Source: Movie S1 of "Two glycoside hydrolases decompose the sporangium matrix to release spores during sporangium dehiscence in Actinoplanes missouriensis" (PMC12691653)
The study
The authors work on Actinoplanes missouriensis, a filamentous soil bacterium that forms sporangia, each holding a few hundred spores embedded in a sporangium matrix. In water, sporangia can undergo dehiscence (opening). They study two related proteins, GimA and GimB, predicted from sequence to be secreted family 5 glycoside hydrolases, using deletion mutants and purified recombinant proteins.

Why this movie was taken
It tests purified His-tagged GimA on sporangia of a double mutant lacking both gimA and gimB. According to the methods, sporangia and mycelia were scraped from agar and kept in 25 mM histidine solution for about 1 h at room temperature, a treatment used to induce dehiscence; 5 µL was then put on a glass slide and mixed with 1 µL of protein solution immediately before observation. Single panel, phase-contrast microscopy, no fluorescent marker. Scale bar 50 µm. No clock is printed; the frame interval and total real duration are not stated.

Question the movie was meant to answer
What, if anything, happens to the double-mutant sporangia and their contents after His-GimA is added, and how does it proceed over time?

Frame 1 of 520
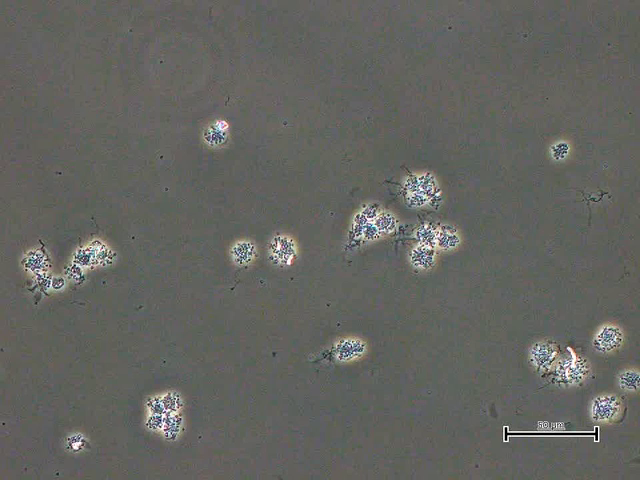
Actinoplanes missouriensis packs its dormant spores into sporangia, which are borne on hyphae, each spore set in a matrix inside a thin envelope. In the wild type, as known from other work, wetting opens the envelope, the matrix gives way, and the spores disperse and swim by flagella as zoospores. GimA and GimB are predicted secreted family 5 glycoside hydrolases, a family that cuts β-linked polysaccharides, so a plausible role is digesting a glycan in the matrix that glues spores together. The experiment asks whether GimA supplied from outside can do what the double mutant cannot do for itself.

At this moment the spores are still held together, despite about an hour in dehiscence-inducing histidine. They form compact masses roughly 10–20 µm across, single or in clusters, some still attached to hyphal fragments. Many masses have knobbly margins where individual spores stand out, and no smooth envelope is evident around them, so these sporangia have probably opened already while their contents stay bound; phase contrast at this scale cannot prove that. Only sparse spore-sized particles lie free between them. If GimA acts on the binding material, spores should loosen and separate; a single frame cannot yet show their motility.

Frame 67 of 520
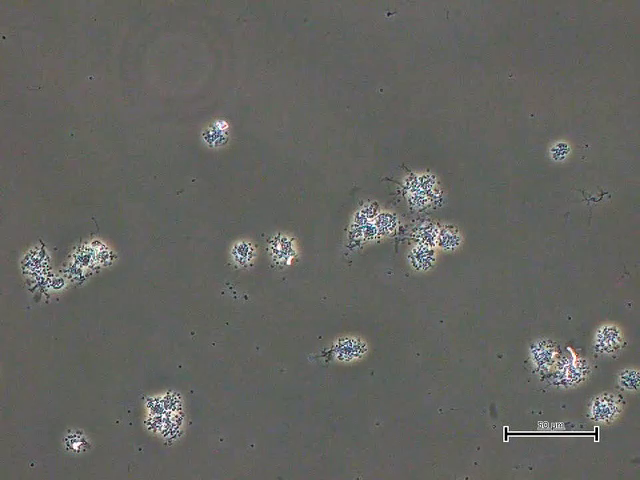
The spore masses have begun to come apart from the outside inward, as expected if GimA is cutting a glycan that glues spores together. Margins have turned ragged, with single spores standing just clear of the mass. In the four-lobed cluster the clefts between lobes have blurred as spores loosen into them, while a few compact sporangia, such as the smallest ones, have changed little. The loosening is gradual, with no sudden burst, which fits an enzyme diffusing in and eroding a gel better than an envelope rupturing under pressure.

Spores are loosening faster than they are leaving: the number lying free in the medium has risen only slightly, although a loose group has appeared below the central pair of sporangia. Free particles move on nearly parallel paths, about 1–2 µm per frame and slowing, while the masses and hyphal fragments stay put. The freshly mixed drop is therefore carrying them, and no spore swimming can be made out yet. Without an untreated mutant in view, the link to GimA remains an inference.

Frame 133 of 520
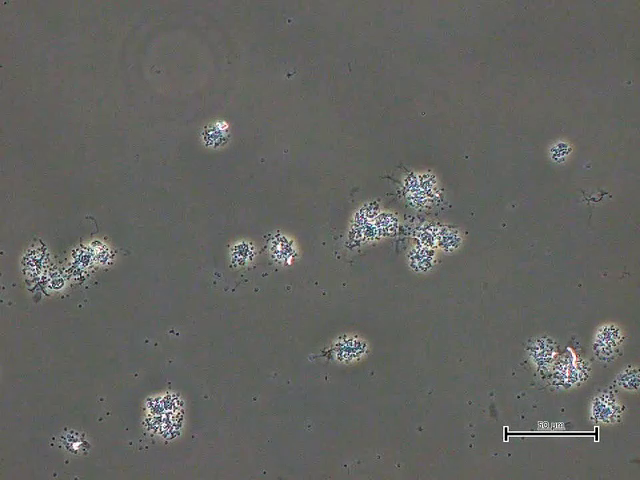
The spores keep shedding from the surface of their masses, as expected if the binding matrix is being eroded gradually and the outermost spores lose their hold first. Loosening is now clearer in the lower-right group, where separate spores surround sporangia that had tighter outlines, and spores also lie in the gap between the upper central sporangium and the three-lobed cluster beneath it. Dense cores persist throughout, and the small isolated sporangium at upper right has hardly changed, so the matrix is not failing equally everywhere; differences in enzyme access or sporangium maturity could explain this.

The loose group that lay below the central pair has travelled away together, in the same direction as inert-looking fragments, so the medium is carrying these spores. That current is fading and has almost stopped by the end of the interval. Against it, a handful of free spores follow long, curved paths of their own, some opposite to the drift, so the first released spores are probably starting to swim. Most free spores still only drift, and more trail behind them, so release is continuing and need not depend on motility.

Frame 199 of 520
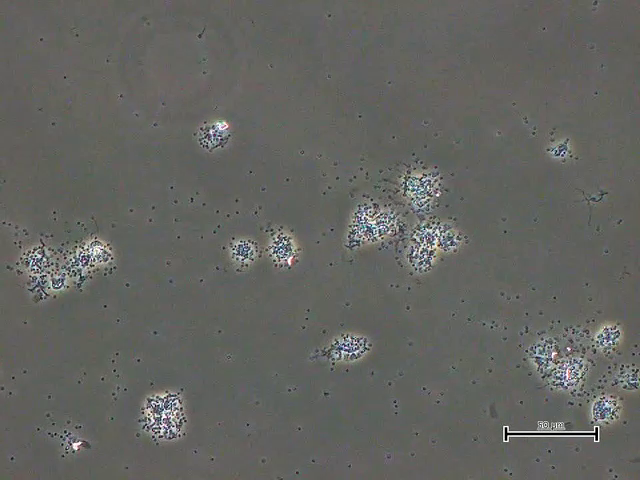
The spore masses are now releasing spores faster, and some of the freed spores are swimming, so dispersal has become active as well as passive. Free spores were accumulating several times faster through the continuous part of this interval than before, which suggests the matrix has weakened in most masses. They are scattered through much of the medium, and a loose cloud surrounds the lower-right group. Part of its apparent late surge comes from a skip in the footage, which restarts with more spores free. The neighbouring sporangium above it has shed its loosened outer spores and shrunk.

The small isolated sporangium at upper right now has a ragged remnant and a trail of spores, so its matrix was slow to yield rather than resistant. The large squarish mass and the elongated one beside a hyphal fragment keep dense cores.

The current has reversed, and most free spores drift slowly with it, at roughly 0.5 µm per frame, jittering as they go. A minority, roughly a tenth, instead run along smooth curved paths at about 1.3–1.6 µm per frame in all directions, some against the drift and past neighbours that move the other way. Flow cannot do that, so these are motile zoospores. The double mutant's spores can therefore still swim once freed. Progressive loosening remains consistent with GimA digesting a spore-binding glycan, although the movie shows neither the cleavage nor an untreated control.

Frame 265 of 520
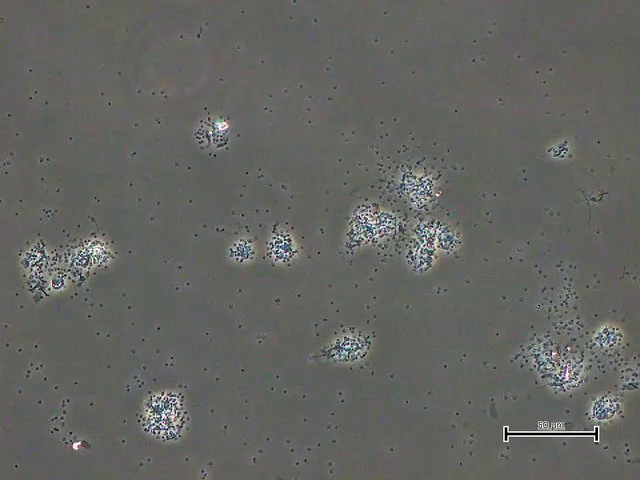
The spore masses keep giving up spores, but at very different rates. The lower-right pair is now the most active source: its two lobes have lost their separate outlines, and a plume of spores extends tens of micrometres above it. The plume lengthens through the interval, with one step where the footage skips ahead. Its spores stay loosely together and move the same way, which suggests carriage by the medium, perhaps with remnants of softened matrix still linking some.

Away from the plume, in the open medium between the masses, a minority of freed spores swim along curved paths in independent directions, several of them crossing or opposing the drift. Release thus yields both drifting and motile spores; whether the drifters are not yet active or lack working flagella is not shown.

Of the three compact sporangia beside this pair, two have barely changed while the third, farthest to the right, has lost most of its spores. They lie in the same fluid, so bulk enzyme supply alone is unlikely to explain the difference; maturity, matrix density or a partly retained envelope might.

The upper central sporangium also sheds a widening halo, and the small lower-left cluster has lost nearly all its spores, leaving mainly a refractile remnant. The upper-right remnant keeps a tight core after its trail cleared, so matrix loss there looks incomplete. Continued outside-in erosion fits GimA digesting the matrix, still without a control.

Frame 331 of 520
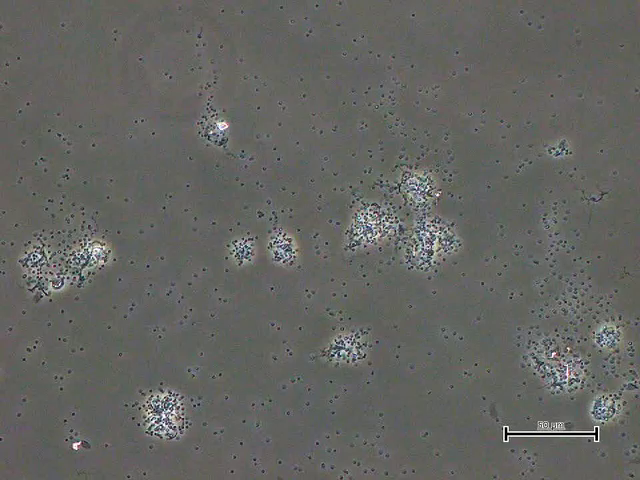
The binding matrix is now failing in several large masses at once, so spores leave in loose batches as well as one by one. In the three-lobed central cluster the clefts have filled with loosened spores and the lobes have merged, suggesting that softening now reaches beyond the surface layer. The upper central sporangium's halo has lifted off as a cloud, the upper-left mass feeds a chain of spores into the current, and the left cluster carries a broad halo. The abrupt widening of these clouds at the end of the interval comes from a skip in the footage, not from a burst of release.

The lower-right plume splits into patches that travel away together, then spread into separate spores while a fresh batch follows. Any matrix still linking them is therefore probably weak. These clouds all head the same way at a steady pace, so the medium carries them. Single spores nearby still swim on curved paths across and against that drift, so active and passive dispersal go on side by side.

The upper-right remnant is nearly the same size as before, while the compact sporangium at the far right is reduced to little more than its hyphae. The large squarish mass still keeps a dense core. GimA digestion remains the likely cause, but no control is shown.

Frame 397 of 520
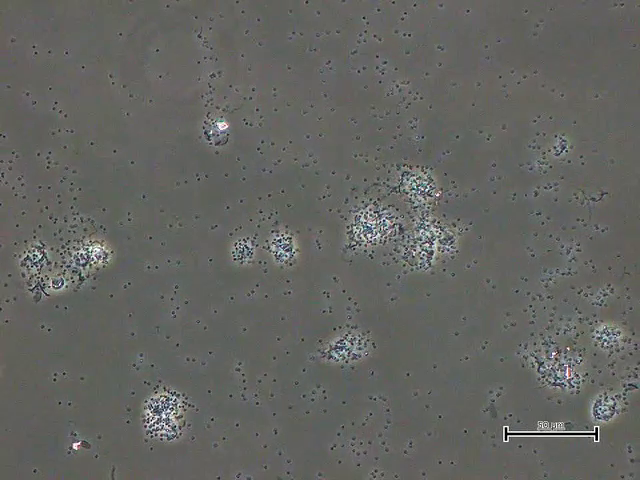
The matrix keeps yielding, and the most active masses are now running low on spores. The lower-right pair has thinned to a loose, gap-filled remnant, and its plume is sparser, probably because few bound spores remain there. The upper-left mass has streamed most of its spores into the current as a chain and now exposes a pale, rounded body with a curved edge. A similar curved outline is appearing at the lower edge of the central cluster where spores have left. These may be envelope or matrix residue that GimA does not remove.

The left cluster keeps renewing its halo as spores drift off it. The central lobes still feed loosened spores into their margins. The upper-right remnant holds on to a small clump, and the large squarish mass and the upper compact sporangium beside the lower-right pair keep dense cores, but the lower one has split open and is hollowing.

A patch of released spores travels roughly 30 µm at a steady pace, loosening as it goes, so these spores are being carried. Elsewhere a minority of single spores swim in independent directions, many against the drift. Most spores end up single and do not visibly re-clump, consistent with loss of the binding material, presumably through GimA.

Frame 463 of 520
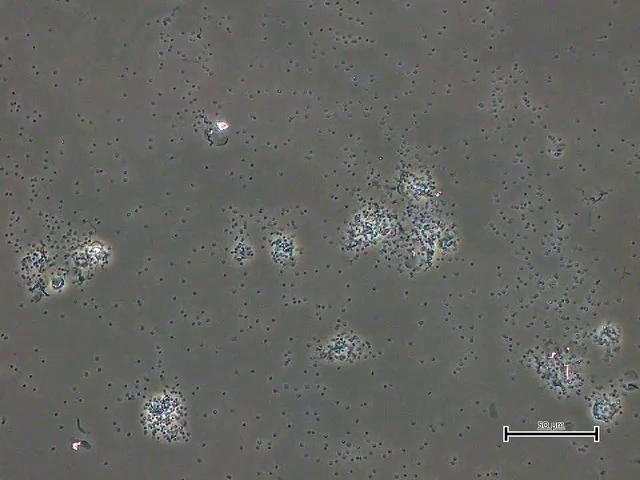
Even sporangia that resisted longest are now giving way, so the late holdouts differ mainly in how slowly their matrix yields. In the small pair left of the central cluster, the left member has shrunk to a small core, and both members carry halos of freed spores. The upper compact sporangium beside the lower-right pair is smaller and looser, and the lower one is now largely a ring of spores around a pale centre. The large squarish mass sheds spores from a rounder, frayed margin but keeps a dense core. The upper-right remnant is down to a few spores. In the central cluster the right-hand lobes have spread further, with gaps opening between spores, so binding is weakening inside the mass too.

The upper-left body has lost nearly all its spores, and the pale body at the lower edge of the central cluster stands clearer as spores leave it. Similar rounded residues at two or more sites could be envelope, or a matrix component that GimA does not remove.

The lower-right plume has resolved from patches into a broad field of mostly single spores that drift together in a current that has turned slightly. Residual links between them have probably gone. A minority of free spores elsewhere still swim, crossing the drifting field on curved paths, so motile zoospores are present although most spores are only carried. GimA remains the likely cause, without a control.

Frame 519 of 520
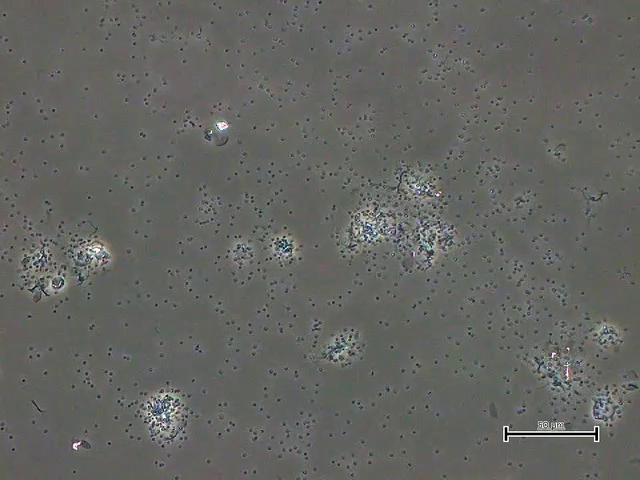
The spore masses are still being dismantled as the movie ends, with most now depleted but few fully emptied. The central lobes have thinned, and the upper central sporangium is reduced to a small group beside its hypha. The elongated mass has shrunk to a looser, rounded group about 20 µm across, the left member of the small pair is now faint, and the lower-right pair is a sparse remnant. The large squarish mass still holds a dense core, but a smaller one, with its lower lobes opened out. The upper-right sporangium is nearly empty.

The pale, rounded bodies at upper left and at the lower edge of the central cluster persist almost bare of spores, and the lower compact sporangium is now a rim around a pale centre. A spore-free residue, perhaps envelope or an uncut matrix component, therefore survives whatever loosens the spores. A similar refractile body in the left cluster was already there at the start, so such bodies need not be products of the treatment.

Released spores remain mostly single. Most drift together in a weakening current, while a few still swim on paths of their own, so the movie ends with passive drift and active swimming side by side. Overall, the mutant's bound spores separate progressively and asynchronously after His-GimA addition, and some emerge as motile zoospores, consistent with digestion of a matrix glycan. Attributing this to GimA's catalytic activity needs buffer-only and inactive-enzyme controls.

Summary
In *A. missouriensis* a sporangium holds its spores in a matrix, and dispersal needs both an open sporangium and a matrix that lets go. At frame 1 the double mutant's spores are still bound in compact masses despite histidine treatment, with no smooth envelope evident. Other work reports that in this mutant the envelope breaks down while the matrix still holds the spores (PMC13293333). After His-GimA addition, margins loosen by frame 67, with few spores yet free, and clefts between lobes fill by frame 133. From about frame 134 free spores accumulate several times faster, and a minority begin to swim on curved, independent paths while most drift in a current that has reversed direction. The lower-right pair sheds a plume by frame 265, loose batches leave several masses by frame 331, and the most active sources run low by frame 397. Late-yielding sporangia follow by frame 463. At frame 519 most masses are depleted, spores fill the medium mostly singly, and some dense cores remain, notably in the squarish mass. This gradual, largely outside-in erosion fits a secreted hydrolase digesting a spore-binding glycan; other work describes the matrix as mainly a polysaccharide that GimA or GimB cuts to oligosaccharides (PMC13390465). Real durations are unknown, and the footage skips ahead several times, so frame number is not a uniform clock.

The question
After His-GimA is added, the double mutant's bound spores separate from their masses and disperse, and some swim. Loosening starts at the surface, later reaches the interior of several masses, and runs at different rates in different sporangia; it is incomplete at the end. Compare frames 1 and 133 for first loosening, 265 and 397 for bulk release, and 519 for the outcome. Swimming is clear from about frame 134: some spores move two to three times faster than the drift, in all directions and even against it, so the mutant's freed spores can be motile zoospores. Most spores only drift. The movie answers clearly what happens and in what order, but only partly whether GimA causes it. It has no buffer-only or inactive-enzyme control, no pre-addition period and no time scale, and it does not show glycan cleavage.

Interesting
1. Only a minority of freed spores, roughly a tenth of those that can be followed, swim at any time. The swimming is well supported; the fraction is approximate and misses very fast swimmers. Spores might need time or a signal to activate flagella, or residual matrix might hinder them. Following single spores from release, with flagella stained, and comparing them with wild-type zoospores would test this.

2. Pale, rounded bodies remain at upper left and at the lower edge of the central cluster after spores leave, and one compact sporangium hollows into a rim. They could be envelope or a matrix component GimA does not cut. Their presence is fairly certain, their identity is not. Electron microscopy, membrane or glycan stains, and added GimB or protease could identify them.

3. Several masses widen before they empty: by frame 265 the footprint of the squarish mass has grown by about a tenth and that of the elongated mass by more than a third. Partly cut matrix may swell with water before dissolving, but loosened spores at the margin could explain the growth. Neighbours also yield at very different times in the same drop. Measuring spore spacing over time with a labelled glycan-binding probe, in age-matched sporangia, would separate swelling, maturity and enzyme access.

